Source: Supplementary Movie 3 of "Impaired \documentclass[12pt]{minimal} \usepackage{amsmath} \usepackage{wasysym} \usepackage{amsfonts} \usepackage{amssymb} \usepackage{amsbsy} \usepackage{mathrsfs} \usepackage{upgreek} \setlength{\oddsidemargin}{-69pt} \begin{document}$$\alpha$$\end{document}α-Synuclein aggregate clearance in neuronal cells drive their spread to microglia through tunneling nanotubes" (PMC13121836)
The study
The authors expose human SH-SY5Y neuroblastoma cells (used as neuronal cells) and human HMC3 microglia to fluorescent alpha-synuclein fibril aggregates and compare their lysosomes and autophagy.

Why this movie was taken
It is part of a set tracking single lysosomes in untreated cells and in cells given aggregates, where the tracked lysosome either carries an aggregate or does not. Here SH-SY5Y cells had 500 nM aggregates for 16 h, and the tracked lysosome is one not associated with an aggregate. Left panel: lysosomes stained with LysoTracker Green, shown in inverted gray (dark spots are lysosomes). Right panel: the red channel, alpha-synuclein labelled with Alexa Fluor 568. The red circle numbered 1 and the red circles joined by lines are a tracking overlay repeated on both panels, not fluorescence. Live spinning-disk confocal, 100x objective, five optical sections 1 µm apart per time point, one time point every 1.537 s; tracks cover about 2 min. A clock is printed top left, partly hidden by dark signal. No scale bar is visible.

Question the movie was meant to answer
How does a lysosome without an aggregate move in an aggregate-treated cell?

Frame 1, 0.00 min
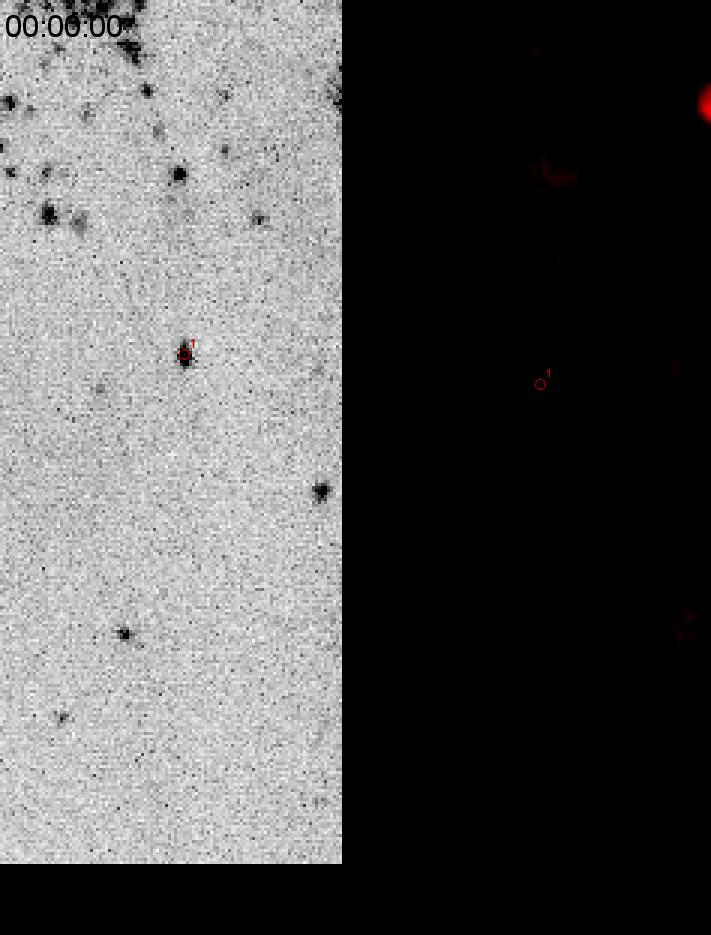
Lysosomes are the acidic, hydrolase-filled compartments where this neuron-like cell degrades endocytosed and autophagic cargo. LysoTracker accumulates in them because they are acidic, so each dark spot reports an acidified organelle, though late endosomes can stain too. Lysosomes are known to travel on microtubules, with dynein pulling them mainly toward the cell centre and kinesins driving them outward, and pauses and reversals are common. This transport lets them meet endosomes and autophagosomes and fuse with them. Alpha-synuclein fibrils taken up by endocytosis commonly end up in lysosomes, where they resist digestion. The experiment asks whether a lysosome without such a load still moves normally in an exposed cell.

After 16 h with aggregates, this cell still has many acidified lysosomes. They crowd at the top edge, probably toward the cell centre, and thin out into a sparse region that holds lysosome 1. That lysosome stains strongly and is slightly elongated, perhaps because it is moving or lies against a neighbour. It has no detectable alpha-synuclein at its position, which fits its selection as aggregate-free. The one bright aggregate lies at the far edge, near another group of lysosomes, and only faint alpha-synuclein appears elsewhere. One frame cannot yet show motion.

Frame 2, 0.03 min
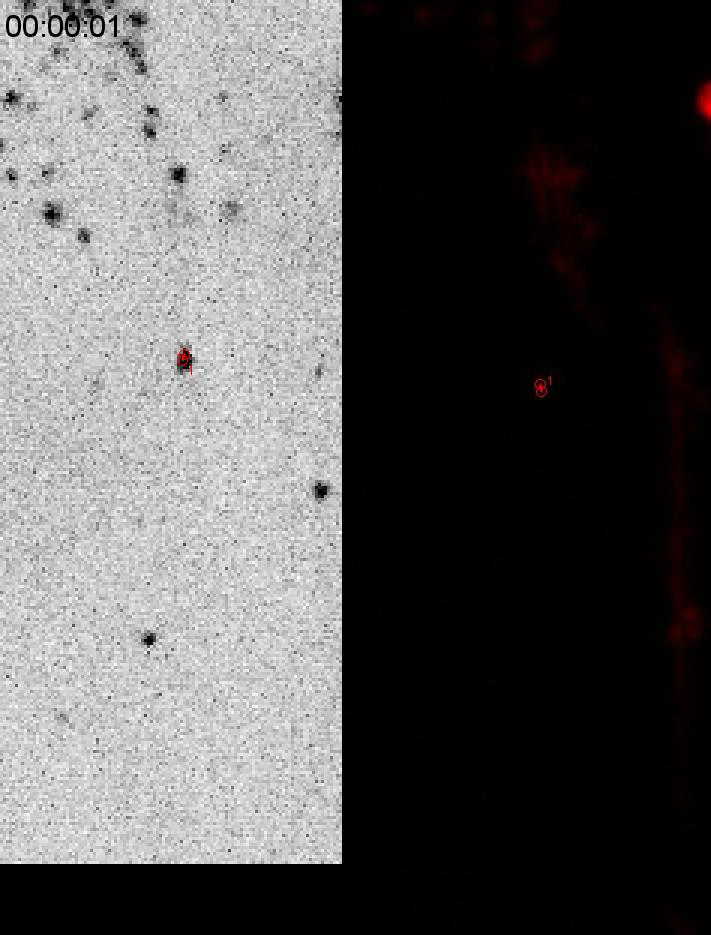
Over this 1.5 s step, lysosome 1 stays nearly in place, shifting by less than its own length, roughly along its long axis. That is no more than a tethered or paused organelle would jiggle, so it gives no sign yet of a motor-driven run and little support for elongation caused by fast movement.

The surrounding lysosomes behave unevenly. Two strongly stained ones barely move, while the isolated lysosome farther from the crowded region appears between one and two body widths sideways, if it is the same one. A jump that size in one step would suit motor transport along a microtubule, so transport has probably not stopped throughout the cell. Other spots fade or sharpen, perhaps because they change depth.

Faint alpha-synuclein now outlines a patch and a long strand, perhaps material along a cell edge or process. Its simultaneous appearance is too fast for uptake and probably reflects display or encoding. Lysosome 1 still has no detectable aggregate.

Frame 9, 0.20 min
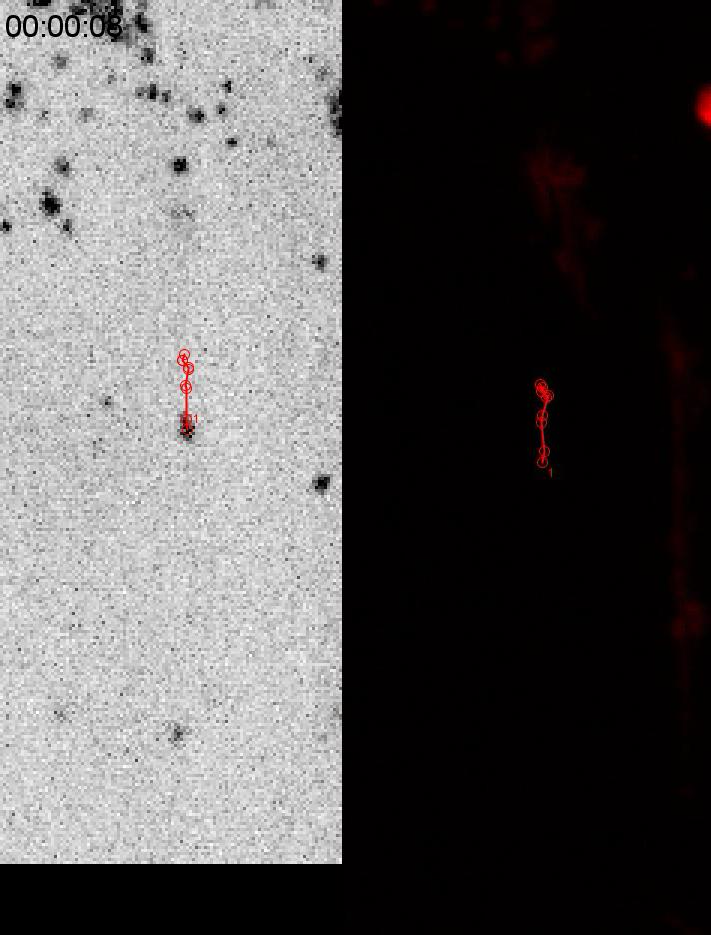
Lysosome 1 has switched from pausing to directed transport, almost certainly pulled by motors along a microtubule. It jiggles in place for the first few seconds, then moves away from the crowded lysosomes along a nearly straight line, fastest around 0.15-0.18 min and slower by 0.20 min. If the crowd marks the cell centre, this run is outward and probably kinesin-driven, but microtubule polarity is not visible here. Its long axis already matched this path during the pause, so it may have been lying along its track.

The distant isolated lysosome heads the same way over the same seconds, fading and blurring, probably as it changes depth rather than losing acidity. Another lysosome also advances into the sparse region near the opposite edge. Meanwhile several strongly stained lysosomes hold nearly still, which argues against stage drift or whole-cell movement and suggests that each organelle's motors or tethers are regulated locally. Lysosome 1 still carries no detectable alpha-synuclein, so in this exposed cell an aggregate-free lysosome can still make a fast run.

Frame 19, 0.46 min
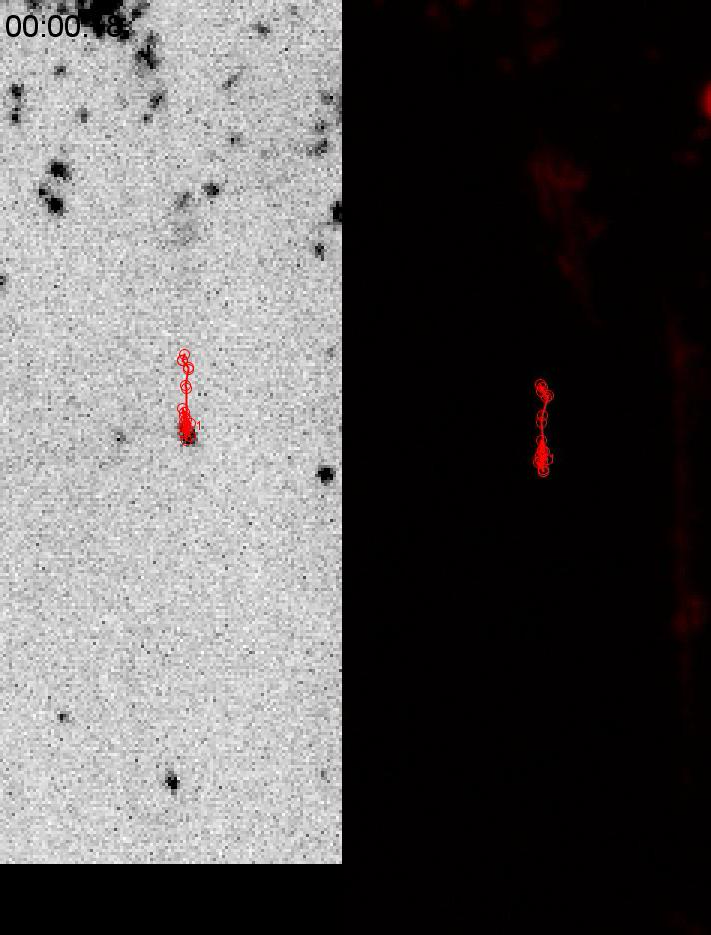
Lysosome 1 has ended its run and now pauses near the farthest point it reached, most likely held by a tether or by opposing motors. It is not fully still: it slips back toward its starting point by about its own length around 0.33 min, then returns outward and settles at or slightly past its earlier stopping place. These small excursions lie mostly along the path of the run, so it is probably still attached to the same microtubule, with dynein and kinesin alternately winning. Confined jiggling on a tether could look similar.

The distant isolated lysosome, if it is the same one throughout, moves outward, reverses clearly near 0.28 min, then goes outward again and slows. Near the crowd, another lysosome advances outward after 0.38 min, while several others hold their places. Bidirectional, stop-and-go transport therefore continues in this exposed cell. Lysosome 1 stays strongly stained, so still acidic, with no detectable alpha-synuclein, so its pause cannot be blamed on a visible aggregate.

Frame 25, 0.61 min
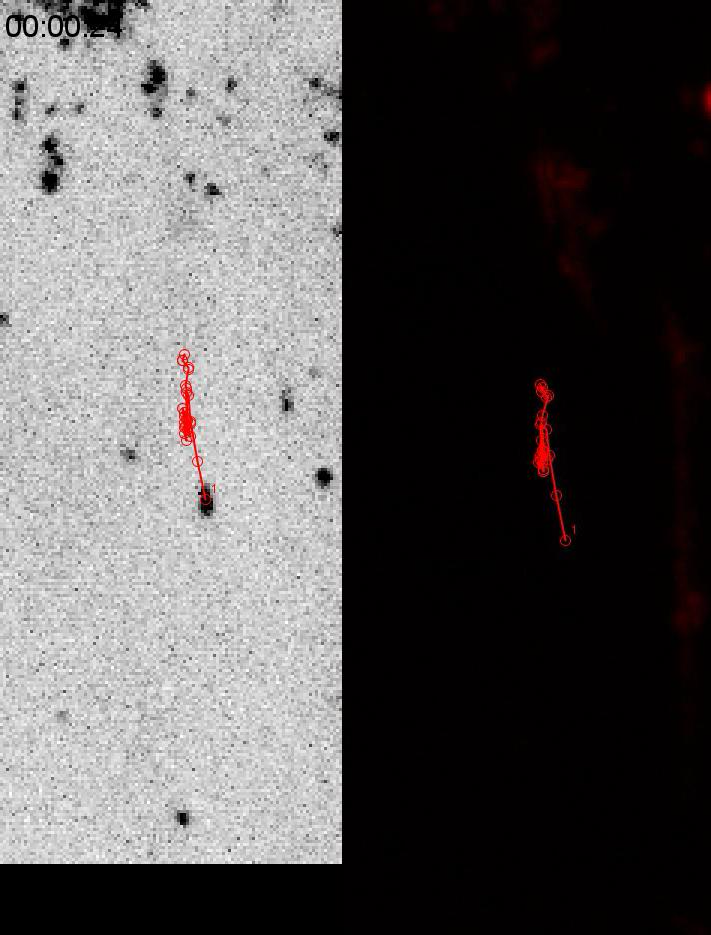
Lysosome 1 leaves its pause by first backtracking, then making a second, longer outward run. Just after 0.48 min it slips about halfway back along its first run and lingers there until 0.53 min. It then reverses, passes its old stopping zone at 0.56 min and moves rapidly beyond it by 0.61 min. Such quick reversals fit dynein and kinesin alternating on one organelle. The new run diverges slightly from the old path, perhaps because the lysosome changed microtubules at the stopping zone or followed a bend.

Another lysosome, or a small group, leaves the edge near the upper group and crosses outward into the sparse region, blurring around 0.58 min, probably from speed or depth. The distant isolated lysosome advances until 0.58 min, then steps back, while the strongly stained lysosome between them stays put. Lysosome 1 remains acidic and shows no detectable alpha-synuclein, so repeated pausing has not prevented long-range transport here.

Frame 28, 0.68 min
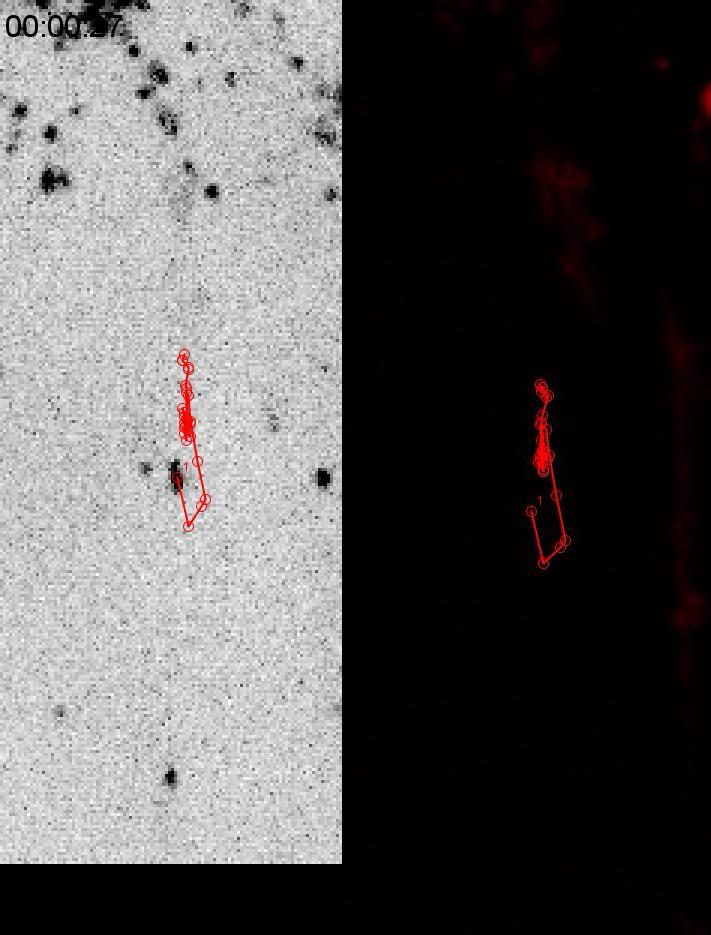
Lysosome 1 slows, turns sideways and then reverses rapidly toward the crowded lysosomes, probably because dynein takes over as its outward run stalls. It barely advances in the first step, then moves outward and sideways while its outline becomes irregular. In the last step it backtracks along a path displaced from its outward route but nearly parallel to it. That fits a switch to a neighbouring microtubule better than retracing one track, though the microtubules are unseen.

The distant isolated lysosome also jumps inward, but during the first step, then pauses. The reversals are therefore not synchronous, which again suggests local motor control. Near the crowd, a cluster strings out into an outward-pointing line, while other strongly stained lysosomes hold still.

A compact alpha-synuclein spot appears at 0.63 min in the upper group of lysosomes beside the bright aggregate, and it coincides with one lysosome at each of the next time points, allowing for the panels' different scales. Both probably entered the imaged depth, and the repeated match makes this very likely an aggregate-bearing lysosome. Lysosome 1 still shows none.

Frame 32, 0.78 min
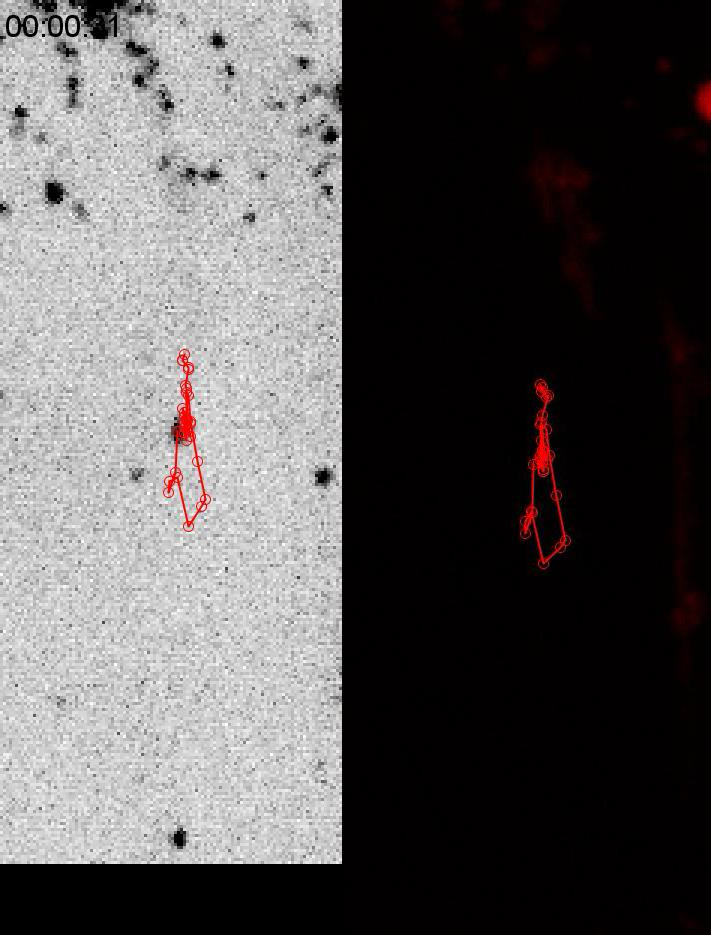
Lysosome 1 first stalls after its inward reversal, then resumes running inward, probably as dynein regains the upper hand. It slips outward and sideways by about its own length over two steps, recovers that ground in the third, and covers roughly twice as much in the fourth. It ends beside the zone where it paused after its first run. The return path stays displaced from the outward path and converges with it there, so that zone may be a microtubule crossing or a tethering site, though neither is visible.

Other lysosomes choose their own directions. The distant isolated one moves steadily outward and slows in the last step, while a faint one in the sparse region accelerates inward and stretches along its path, probably reaching the crowd, though its identity is uncertain there. A strongly stained neighbour holds still.

Lysosome 1 remains acidic without detectable alpha-synuclein, so this exposed cell still supports transport in both directions.

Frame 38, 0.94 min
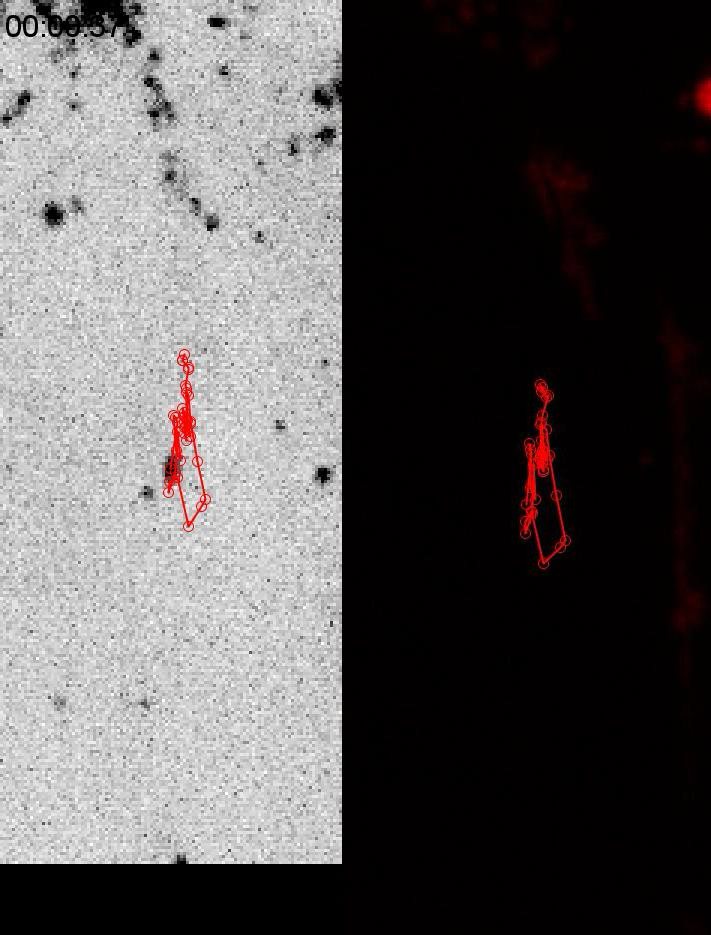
Lysosome 1 now shuttles rather than travels, probably because neither dynein nor kinesin wins for more than a few seconds. It steps outward, resumes inward quickly by 0.86 min, pauses beside its earlier stopping zone until 0.91 min, then makes a fast outward step. All these moves stay on the displaced, parallel path of its last return, which supports a second track, and the zone again acts as a turning point. A faint lysosome close by shifts much less, so the cytoplasm is not simply carrying both.

In the sparse region, a small alpha-synuclein spot appears at 0.86 min with a faint lysosome at the matching position. Both jump inward to 0.89 min and then back outward by 0.94 min. Sharing a reversal as well as a direction makes chance overlap unlikely, so that lysosome probably carries aggregate and still moves both ways. Lysosome 1 shows no alpha-synuclein.

Near the crowd, lysosomes rearrange from a curved row into an outward-pointing line, perhaps along a shared microtubule. The distant isolated lysosome creeps outward and is leaving the field.

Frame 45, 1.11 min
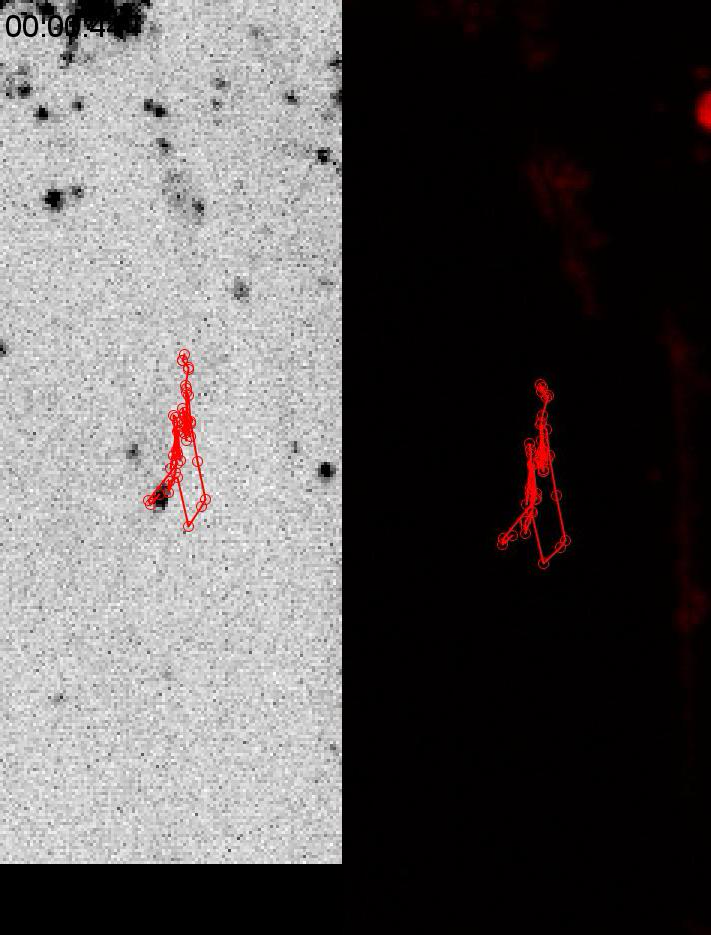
Lysosome 1 keeps changing direction, then leaves its shuttling path on a new oblique course, probably because its motors have engaged another microtubule. It first jumps inward to the old stopping zone, drifts outward until 1.01 min, then by 1.06 min runs outward and sideways. It holds there for one step and starts back. A sideways bend of the same microtubule could look similar. A fainter lysosome passes close by, creeping inward as lysosome 1 moves out, so cytoplasmic flow is unlikely to be driving either one.

The lead lysosome of the line near the crowd breaks away outward, fastest between 1.04 and 1.06 min, then slows and fades, probably by changing depth. The one behind it stays, so the line is not being hauled as a unit. At the outer edge, a strongly stained lysosome re-enters near 1.01 min, probably the distant isolated one reversing, and soon leaves again.

The small alpha-synuclein spot keeps creeping outward with its faint lysosome, strengthening the case that a loaded lysosome can still move, slowly here. Lysosome 1 shows no aggregate distinguishable from the overlay.

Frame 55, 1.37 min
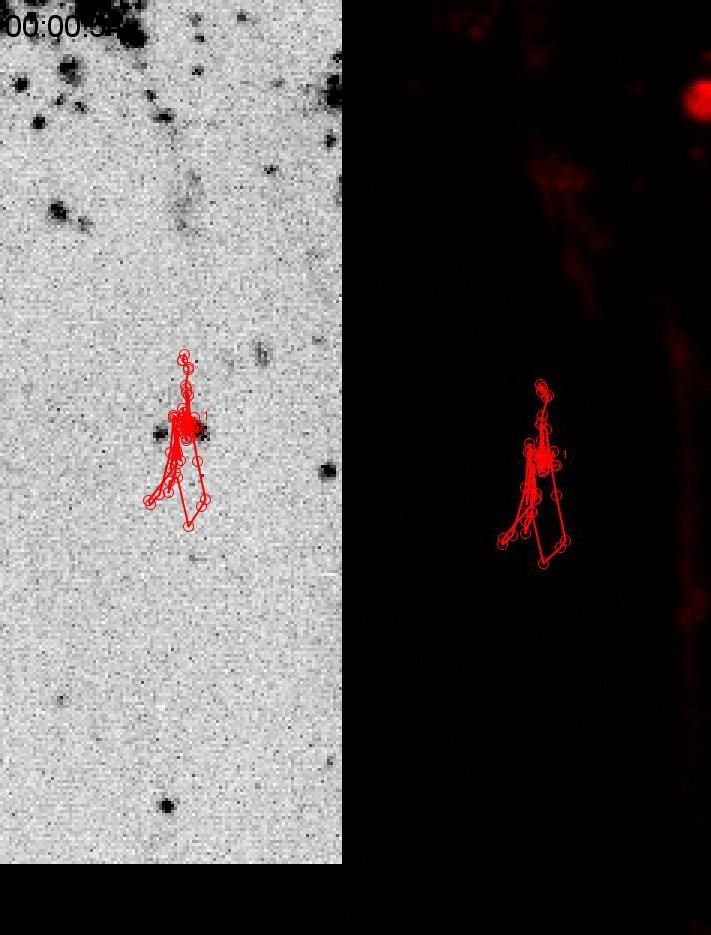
Lysosome 1 abandons its oblique outward course and returns quickly to its habitual stopping zone, probably because dynein takes over. It covers the inward distance in two similar fast steps, between 1.11 and 1.16 min. It then lingers, shifting sideways by about one to two of its own lengths with only short steps in and out. It ends on the side nearer its first outward run, as expected if microtubules cross here, although a loose tether could also let it swing.

A neighbouring lysosome shifts sideways, pauses and steps inward, ending beside lysosome 1 without visibly merging. The one that had led the line near the crowd keeps creeping steadily outward. At the outer edge, a strongly stained lysosome hovers, then moves inward in two jumps after 1.27 min, perhaps the distant one returning. The nearby stationary lysosome still holds, so control remains local.

The small alpha-synuclein spot advances once more, then reverses and runs inward to 1.19 min with its faint lysosome, in steps nearly as long as lysosome 1's fast ones. It can no longer be followed after that. A loaded lysosome here can thus run quickly as well as creep. Lysosome 1 shows no distinguishable aggregate. The printed clock advances exactly one second per time point, so the runs would be faster than the minute labels imply if it records real time.

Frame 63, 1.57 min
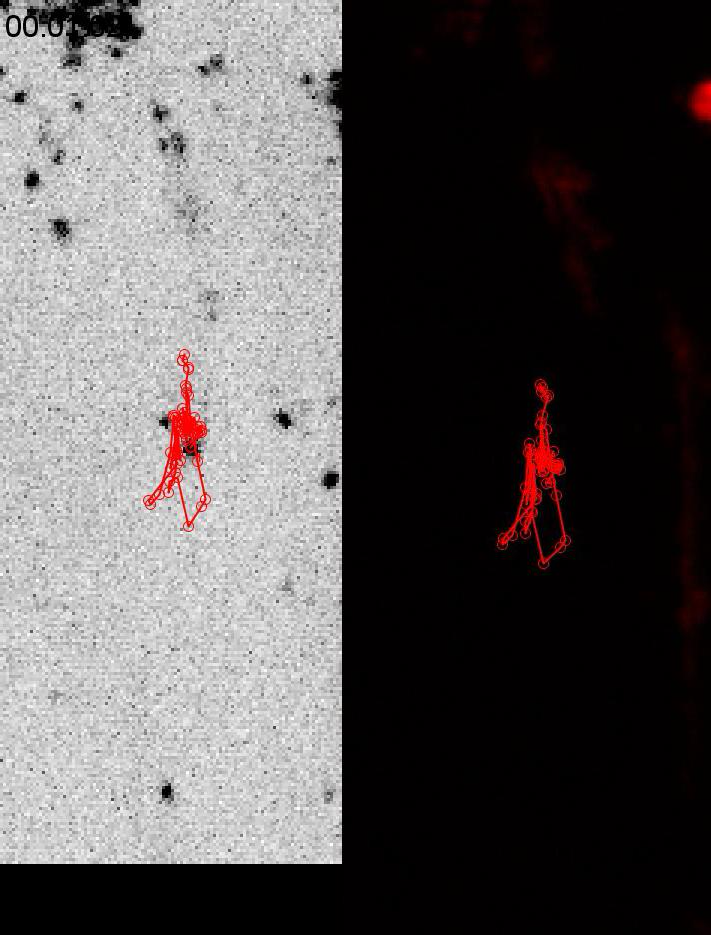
Lysosome 1 is now paused and confined rather than running. It holds its position in the habitual stopping zone until 1.52 min, then makes one short step outward and sideways and stays nearby. Opposed motors or a local tether would explain this, and the strong stain shows that it is still acidic. The neighbour beside it fades and reappears, probably by changing depth, with no visible merging.

The pause is local, because other lysosomes travel. The one creeping outward from the crowd speeds up until it is almost level with lysosome 1, fastest in the last step, and sharpens as if entering focus. From 1.49 min a small alpha-synuclein spot moves outward beside it, still separate from it. The strongly stained lysosome that had long stood still begins to slide outward in the last step. A faint one emerges from the diffuse patch near the crowd and also heads outward. Near the crowd, one lysosome jumps outward to the strongly stained pair after 1.49 min while the pair's smaller member appears to leave inward, though its identity is uncertain. The lysosome that entered from the outer edge creeps inward, with one small outward slip.

No alpha-synuclein is distinguishable at lysosome 1, so an aggregate-free lysosome here alternates long runs with long pauses.

